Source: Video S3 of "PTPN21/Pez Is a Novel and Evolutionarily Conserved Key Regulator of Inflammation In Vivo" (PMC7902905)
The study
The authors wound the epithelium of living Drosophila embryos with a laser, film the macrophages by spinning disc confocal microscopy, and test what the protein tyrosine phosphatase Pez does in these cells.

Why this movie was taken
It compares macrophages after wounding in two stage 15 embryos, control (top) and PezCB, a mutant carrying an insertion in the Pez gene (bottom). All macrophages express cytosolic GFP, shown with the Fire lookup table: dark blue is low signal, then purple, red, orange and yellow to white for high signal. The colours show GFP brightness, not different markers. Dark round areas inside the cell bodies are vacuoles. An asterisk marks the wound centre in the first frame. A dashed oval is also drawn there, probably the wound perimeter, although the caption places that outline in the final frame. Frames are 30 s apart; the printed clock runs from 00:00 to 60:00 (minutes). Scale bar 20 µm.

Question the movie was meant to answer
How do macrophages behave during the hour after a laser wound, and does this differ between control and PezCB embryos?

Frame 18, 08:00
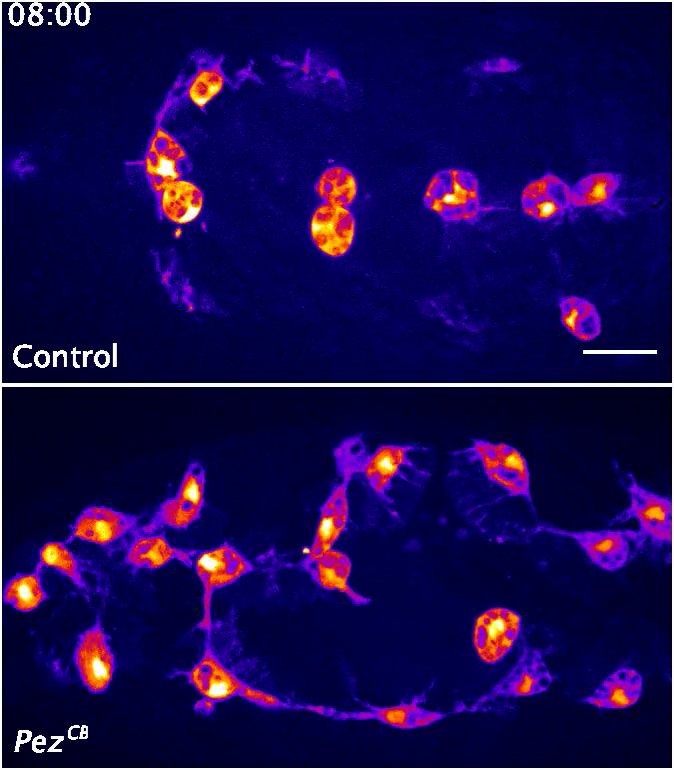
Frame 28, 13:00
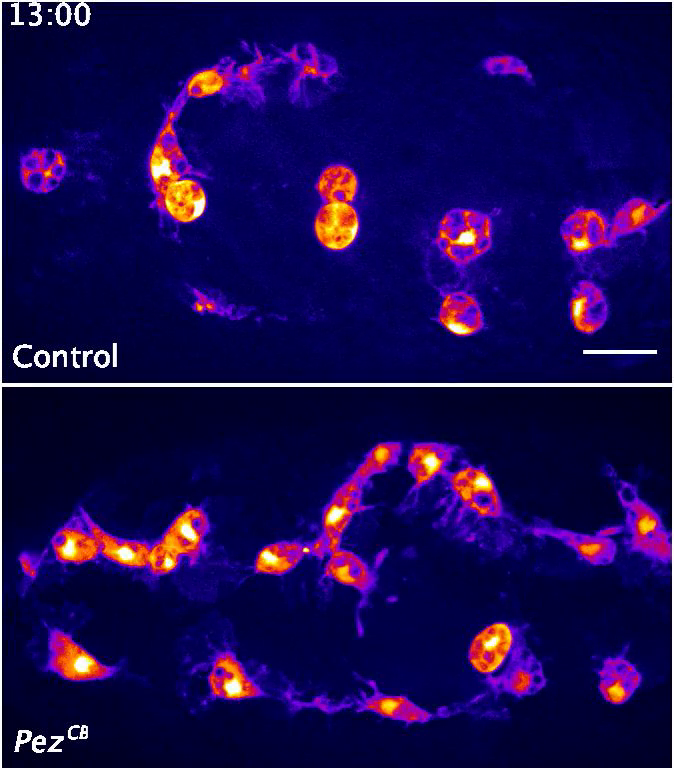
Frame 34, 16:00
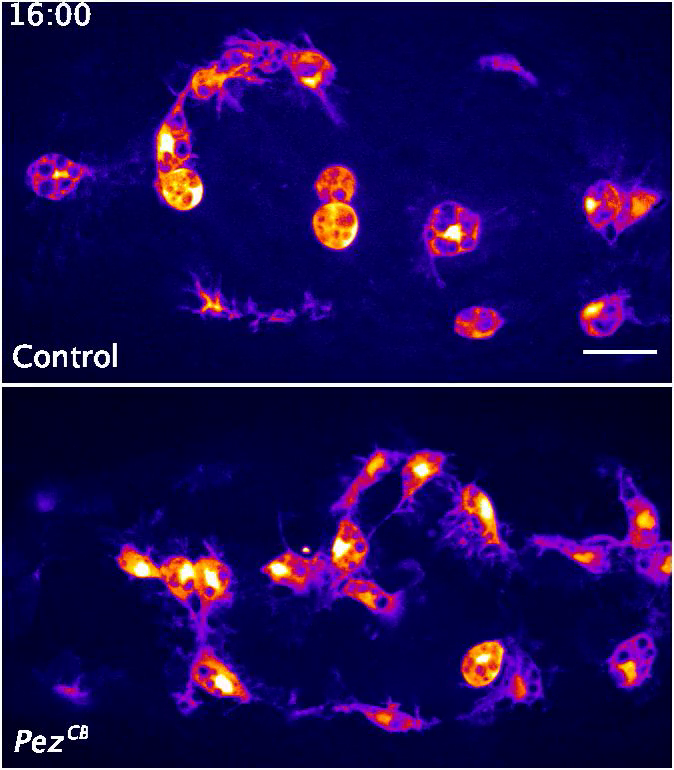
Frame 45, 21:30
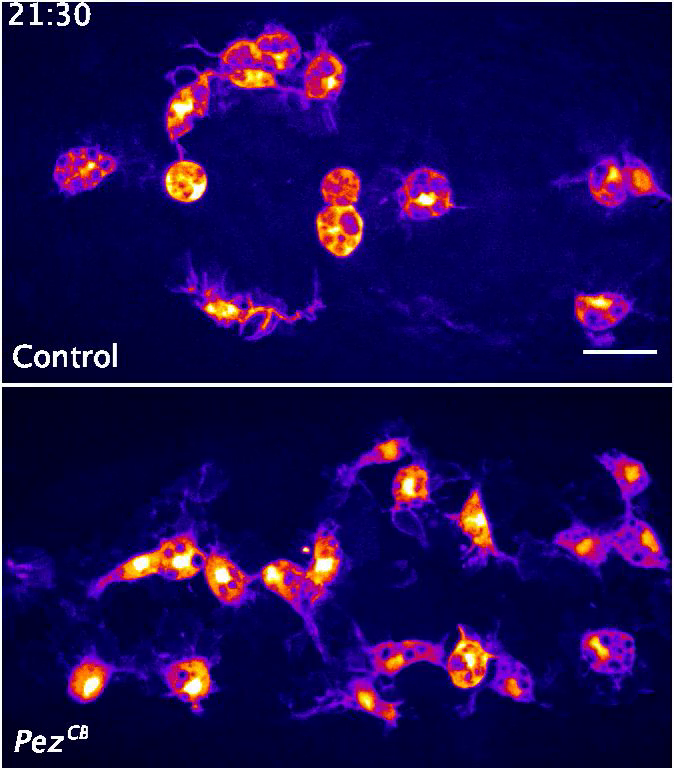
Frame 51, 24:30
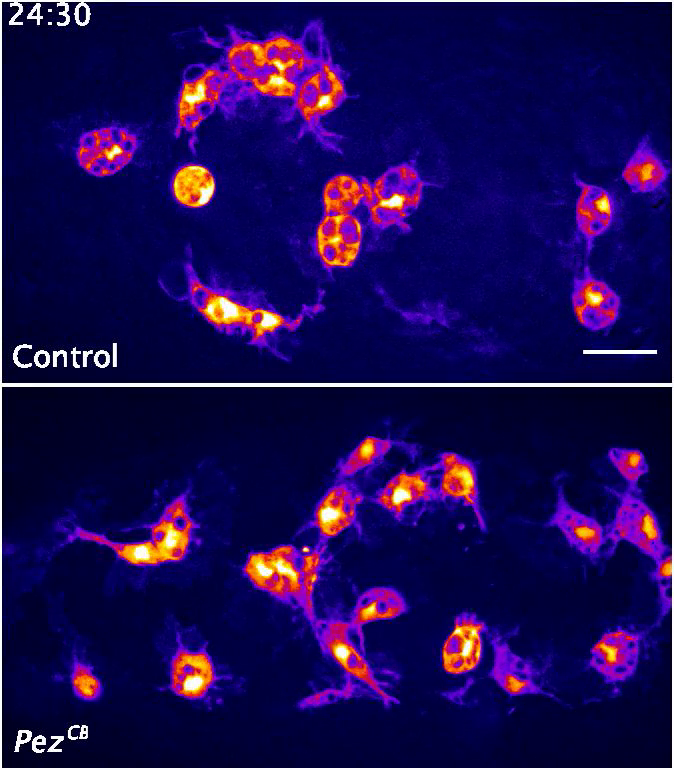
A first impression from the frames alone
Few visible sideways arrivals account for the growth of the control ring. Seen: the control margin grows from about five cells to about sixteen, but only a few macrophages can be followed crawling in from the sides. Most of the upper arc and the whole lower group first appear at the margin as dim, branched shapes, then brighten in place into vacuolated bodies (about 08:00-28:00). Inference: much of the accumulation may be cells coming up from deeper tissue, or cells already below the wound being pulled or flattened into focus. If so, the genotype difference could lie in emergence from depth, or in how many cells lie beneath the wound, rather than in lateral chemotaxis. The notes mention focus as a caveat but do not treat it as the possible main route.

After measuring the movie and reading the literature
Early wound macrophages appear in place, route unseen
In the one control fly embryo filmed, all five macrophages newly detected at the wound in the first 20 minutes appeared at its upper or lower end, protrusions first and bodies later, instead of being seen to crawl in; where they came from could not be tested.

The origin of these cells cannot be tested here: the movie is a projection, the stack depth is not given, and no side view exists. What can be tested is how the ring grows.

After a laser wound in the belly skin of a fly embryo, macrophages gather in a ring. In the one control embryo the body count rises from 5-6 to 11-12 by 28 minutes, and the whole net rise is at the upper and lower ends of the wound (1 to 8-9 cells). All five of the five new tracks that begin before 20 minutes start there. At both ends a faint veil with spikes comes first, then vacuole-filled bodies, and the patch widens outward. Midline cells stay equally sharp, the background is flat, and the rise is gradual, so a focus step is not the cause. The observation stands, with limits: at least one cell does arrive from the side, the tracker's zone is too wide to prove that no others did, and the flanks also grow after 35 minutes.

The full sequence repeats at the lower edge of one rescue embryo, one of three panels in that movie. A Draper-eGFP movie shows protrusions without bodies but ends too early. Against a wound-specific reading, signal also rises in the outer strips of the unwounded mutant, though not of the unwounded control.

The reader proposed arrival from deep tissue. I think, as inference, that sideways arrival around the curved belly is likelier (about 65%). Macrophages spread to the nerve cord edges under the skin; at 30 µm from the midline the surface would be about 6 µm lower (assumed radius). A shallow or high stack would miss bodies there and catch their front edges first. A 20 µm stack, as used elsewhere, might not miss them, and inward travel is never seen. Cells already at the wound ends coming into focus (about 20%) and true emergence from depth (about 12%) remain open.

The suggestion that the Pez difference lies in hidden cells is not supported. Pez mutants have more ventral macrophages, less direct paths and later arrival, and strong growth also occurs in the non-rescued dFERM embryo. One embryo per genotype, with different cells in view at the start, cannot decide it.

Figure 1B shows the same frames without this comment. The nearest paper already excludes macrophages absent from the view when scoring responders. What is left is a modest description and a caution for 2D tracking.

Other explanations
1. Cells already at the poles that flatten or are pulled into focus: about 20%. For: a faint process near each pole at frame 3; outward widening. Against: pole counts rise from 1 to 8-9, more than the faint objects seen.
2. Emergence from deeper tissue (midline pores, far side of the nerve cord): about 12%. For: macrophages occupy midline pores at stage 15. Against: 5 of 5 early new tracks start about 30 µm off the midline; the nerve cord normally excludes macrophages. Not excluded.
3. Whole-field focus drift or scaling: about 3%. Against: steady midline sharpness, flat background, poles rising about 8 min apart.
4. Division or fragmentation: not tested.
Genotype reading (the mutant differs in hidden cells, not chemotaxis): not supported here. Pez mutants have more ventral macrophages, lower meandering index and later arrival. Signal also grows strongly from near zero in the non-rescued dFERM upper arc (23 to about 1,250 px), though some of those bodies visibly travel. One embryo per genotype; the mutant's lateral rows are in view at frame 1, so the panels do not sample the same cells.

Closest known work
Nearest: PMC7428013 (opened). Same stage 15 ventral wound assay; it scores % responders only from cells visible just after wounding and leaves out those already at the wound or absent from the field of view; it also shows macrophages in midline pores. What is left as new: only the description that early recruits at the wound poles appear protrusion-first, in 1 control and 1 rescue embryo.
PMC8060507 (opened): same visible-before-wounding measure, stack about 20 µm.
PMC2830251 (opened): migration to nerve cord edges, superficial at the midline; anatomy only.
PMC4985561 (opened): automated tracking and a 2D gradient model; nothing on out-of-stack arrivals in the passages read.
PMC6432709 (opened): search words gave no passage.
Other hits: abstracts only.

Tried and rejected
- Focus drift, refocus step, background scaling: not supported.
- Automatic births after about 30 min (10 of 15 in control): discarded as track breaks.
- Zero lateral entries from the tracker: not used as proof, since its ring zone is too wide.
- Genotype contrast, 5 versus 1 early births: not claimed; one embryo each, different wound position and starting cells.
- mmc5 panels: Pez2 starts with many cells already at both edges and grows about two-fold; dFERM grows strongly. Thus the pattern is not specific to working Pez.
- Unwounded mmc3: control outer strips fluctuate without trend (258-1698 px); PezCB strips rise from 1072 to as much as 3530 px, so cells enter the edges of a view without any wound. This weakens the wound-specific reading.

